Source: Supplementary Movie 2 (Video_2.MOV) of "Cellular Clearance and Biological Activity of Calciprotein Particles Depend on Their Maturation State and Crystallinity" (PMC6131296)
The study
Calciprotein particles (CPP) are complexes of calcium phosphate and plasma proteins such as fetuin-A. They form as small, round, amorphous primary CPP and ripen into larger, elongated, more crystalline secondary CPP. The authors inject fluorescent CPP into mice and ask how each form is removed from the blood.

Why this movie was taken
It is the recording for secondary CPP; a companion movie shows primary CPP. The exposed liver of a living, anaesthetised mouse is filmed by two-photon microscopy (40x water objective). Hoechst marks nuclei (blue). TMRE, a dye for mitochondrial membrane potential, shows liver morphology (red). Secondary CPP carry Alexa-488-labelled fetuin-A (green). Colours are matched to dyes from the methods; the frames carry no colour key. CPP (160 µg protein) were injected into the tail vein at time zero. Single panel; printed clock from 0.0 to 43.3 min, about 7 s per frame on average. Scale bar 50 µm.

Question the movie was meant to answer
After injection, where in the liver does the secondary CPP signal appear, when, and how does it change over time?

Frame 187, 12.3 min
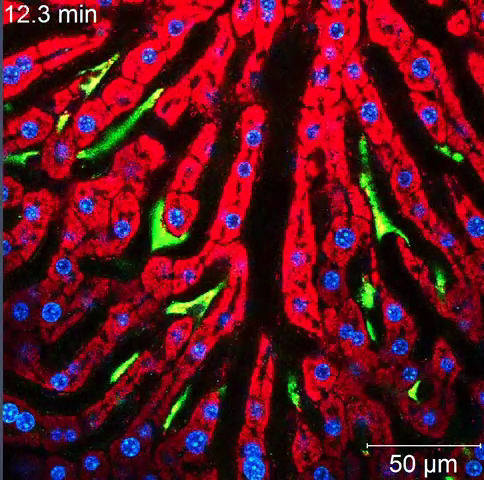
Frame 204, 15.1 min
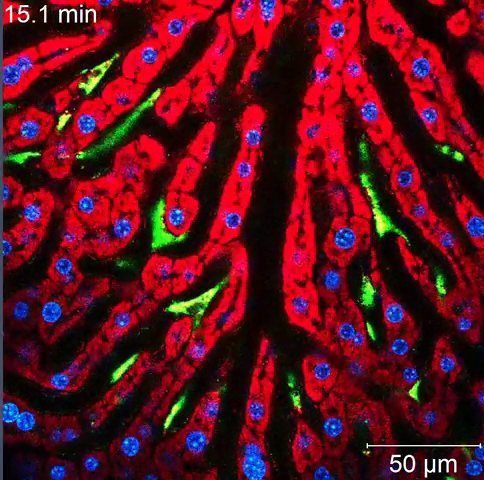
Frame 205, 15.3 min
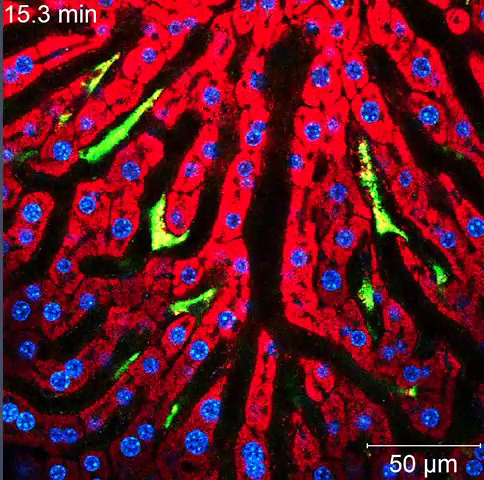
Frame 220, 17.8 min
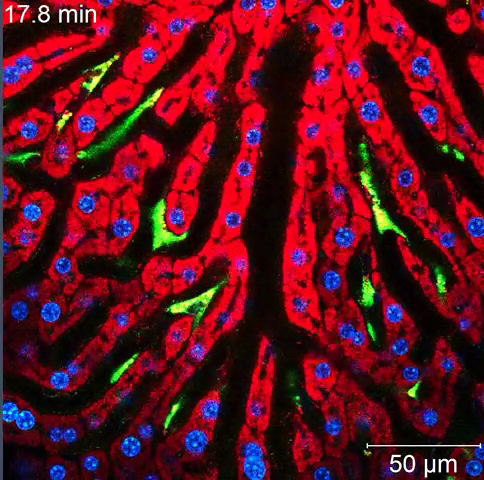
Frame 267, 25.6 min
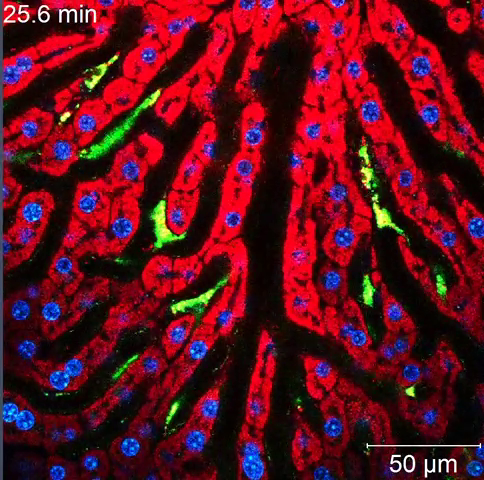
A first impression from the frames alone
Loaded sinusoidal cells draw their cargo into a few clumps and lose labelled arms within about 30 min. At similar tissue levels the curved cell's hook shortens almost to nothing. The branched cell goes from one continuous process to separate bright clumps, and its lower process becomes a row of beads. The remaining bodies stay bright, so uniform bleaching fits poorly. Fusion of endosomes or lysosomes around mineral cargo would do this, and so would retraction of the processes themselves after a large mineral load. The second would be a change in macrophage shape and reach, not only cargo sorting, and could lower later capture. Saturation hides whether total label falls.

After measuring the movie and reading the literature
Particle glow shrinks in most labelled liver cells
After liver cells took up fluorescent calcium-phosphate particles in one mouse, the bright area shrank beyond general dimming in 9 of 14 labelled cells over about 35 minutes and broke clearly into beads in one; whether cargo moved inside the cells, was lost, or the cell arms pulled in was not tested.

The tests that would separate cargo sorting from shape change are absent: no membrane or lysosome marker, no unsaturated signal, no inert-particle control and no second dose. What follows concerns displayed label in one secondary-particle movie.

Kupffer cells take up calciprotein particles from sinusoidal blood. The first reader saw two loaded cells draw their label into clumps and lose labelled arms. That is there. In plane-matched frames the curved cell's area falls from 1050 to 556 px and the branched cell's from 1207 to 590 px, with drift under 2 px. The branched cell's lower arm becomes beaded, and the curved cell keeps a thin, dim rim, so the arms dim without vanishing.

The shrinkage is common but not universal. Nuclei seen in green also dim, losing up to 35% of summed signal and 53-71% of thresholded area, so raw areas overstate the effect. After scaling early frames by that dimming, 9 of 14 labelled cells still lose at least 30%, 2 lose less and 3 gain; label spread contracts in 10 of 14. Pieces rise in only 4 of 14, clearly in the branched cell alone (3 to 8). Maximum projections through the breathing range fall in 8 of 9 cells, including one that was stable in the median.

The primary-particle movie shows an even fill turning granular in both cells viewed closely, with puncta marking the arms of one Y-shaped cell after the fill fades. Unevenness rises in 2 of 3 measured cells. This, and low residual signal over most of the early core in 10 of 14 cells, makes sorting plus loss of label my preferred reading, at about 60%.

Several results do not favour it. In 4 of 14 cells more than 30% of the core falls to 20 or below. Vacated zones look like lumen, and in the branched cell the red there drops from 55 to 16 (pre-injection plane match only 0.86). Contraction fits retraction equally well. Spot counts show no steady coarsening. Retraction stays at about 25%.

The paper describes uptake, later endothelial signal and "no decline" in Kupffer fluorescence, but its trace is flat near 4,100 units and probably clipped. Passages read do not mention compaction; fixed sections at 10 min show clumps in F4/80 cells. The nearest live study reports nanosphere cargo moving along Kupffer cells without major shape change. What is left as new is modest: a time course of label compaction for secondary particles, cause untested.

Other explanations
1) Retraction or thinning of processes: about 25% as main cause, and a part in the hook is plausible. For: lumen-like vacated zones (hook G 11.5 and R 13, lumen 7 and 17), contraction in 10 of 14, broad hook web reduced to a wall-hugging rim. Against: dim beaded arm remnants in the two named cells; in 1 of 4 cells tested (cell 3) red in the vacated zone stays above lumen (49 versus 24). The lumen test is weak: arm puncta in the primary movie also lie on lumen-like grey.
2) Bleaching or dimming plus saturation: about 10% as main cause; certainly contributes. It accounts for the raw nuclear piece counts and much of the loss in cells 2 and 3. Against it as sole cause: 9 of 14 exceed the strongest nuclear dimming, while 3 rise. Hoechst bleed is an imperfect proxy for Alexa 488.
3) Drift, tilt or focus: about 5% as main cause. Against: plane-matched loss, and loss in 8 of 9 maximum projections. It may explain cell 7, and local tilt is not excluded without a volume.
4) Transfer to endothelium: a possible drain. Small off-macrophage puncta rise from 69 to 243 and the paper's LSEC trace rises late, but no pixel links them to the arms.

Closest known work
Nearest: PMC9525399 (opened passages). Mouse liver intravital imaging with 100-nm nanospheres: internalisation up to 10 min, material then "moves intracellularly to both sides of the cell", no major change in Kupffer shape. Same: live redistribution of cargo. Differs: polystyrene, spreading rather than compaction. Left as new here: a roughly 35-min shrinkage and compaction of secondary CPP label in 9 of 14 cells of one movie.
PMC11884593 (opened passages): Kupffer cells smaller and rounder 16 h after mRNA-LNP by F4/80; same kind of shape change as the rival, different cargo and time.
PMC2146996 (opened passages): gold clustered in Kupffer lysosome-like organelles; same end state, fixed tissue.
PMC8116800 (opened passages): leupeptin preserves fetuin-A signal in kidney tubules; supports proteolytic loss, but in another cell type.
PMC10354229, PMC9512794 (abstracts only): endolysosome clustering and phagosome motility in phagocytes.
PMC3620111 (opened): only a background remark on lysosomal crystal dissolution.

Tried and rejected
Raw thresholded area and piece counts: nuclei show similar area loss and piece gain, so both were redone with dimming-scaled early frames. Vacated zone against lumen: not decisive; the branched cell favours retraction or plane mismatch, cell 3 favours retention, two are undecided. Spot counts: no steady trend in the secondary movie and noise-inflated in the primary. In the primary Y cell, area >40 falls to 373 px then recovers to 587 as background brightens, so its late course is unreliable. Boosted red and blue follow bright green and give no independent outline. Whole-frame green in movie 1 rises from 11.6 to 23.4 with background. Summed green is clipped.

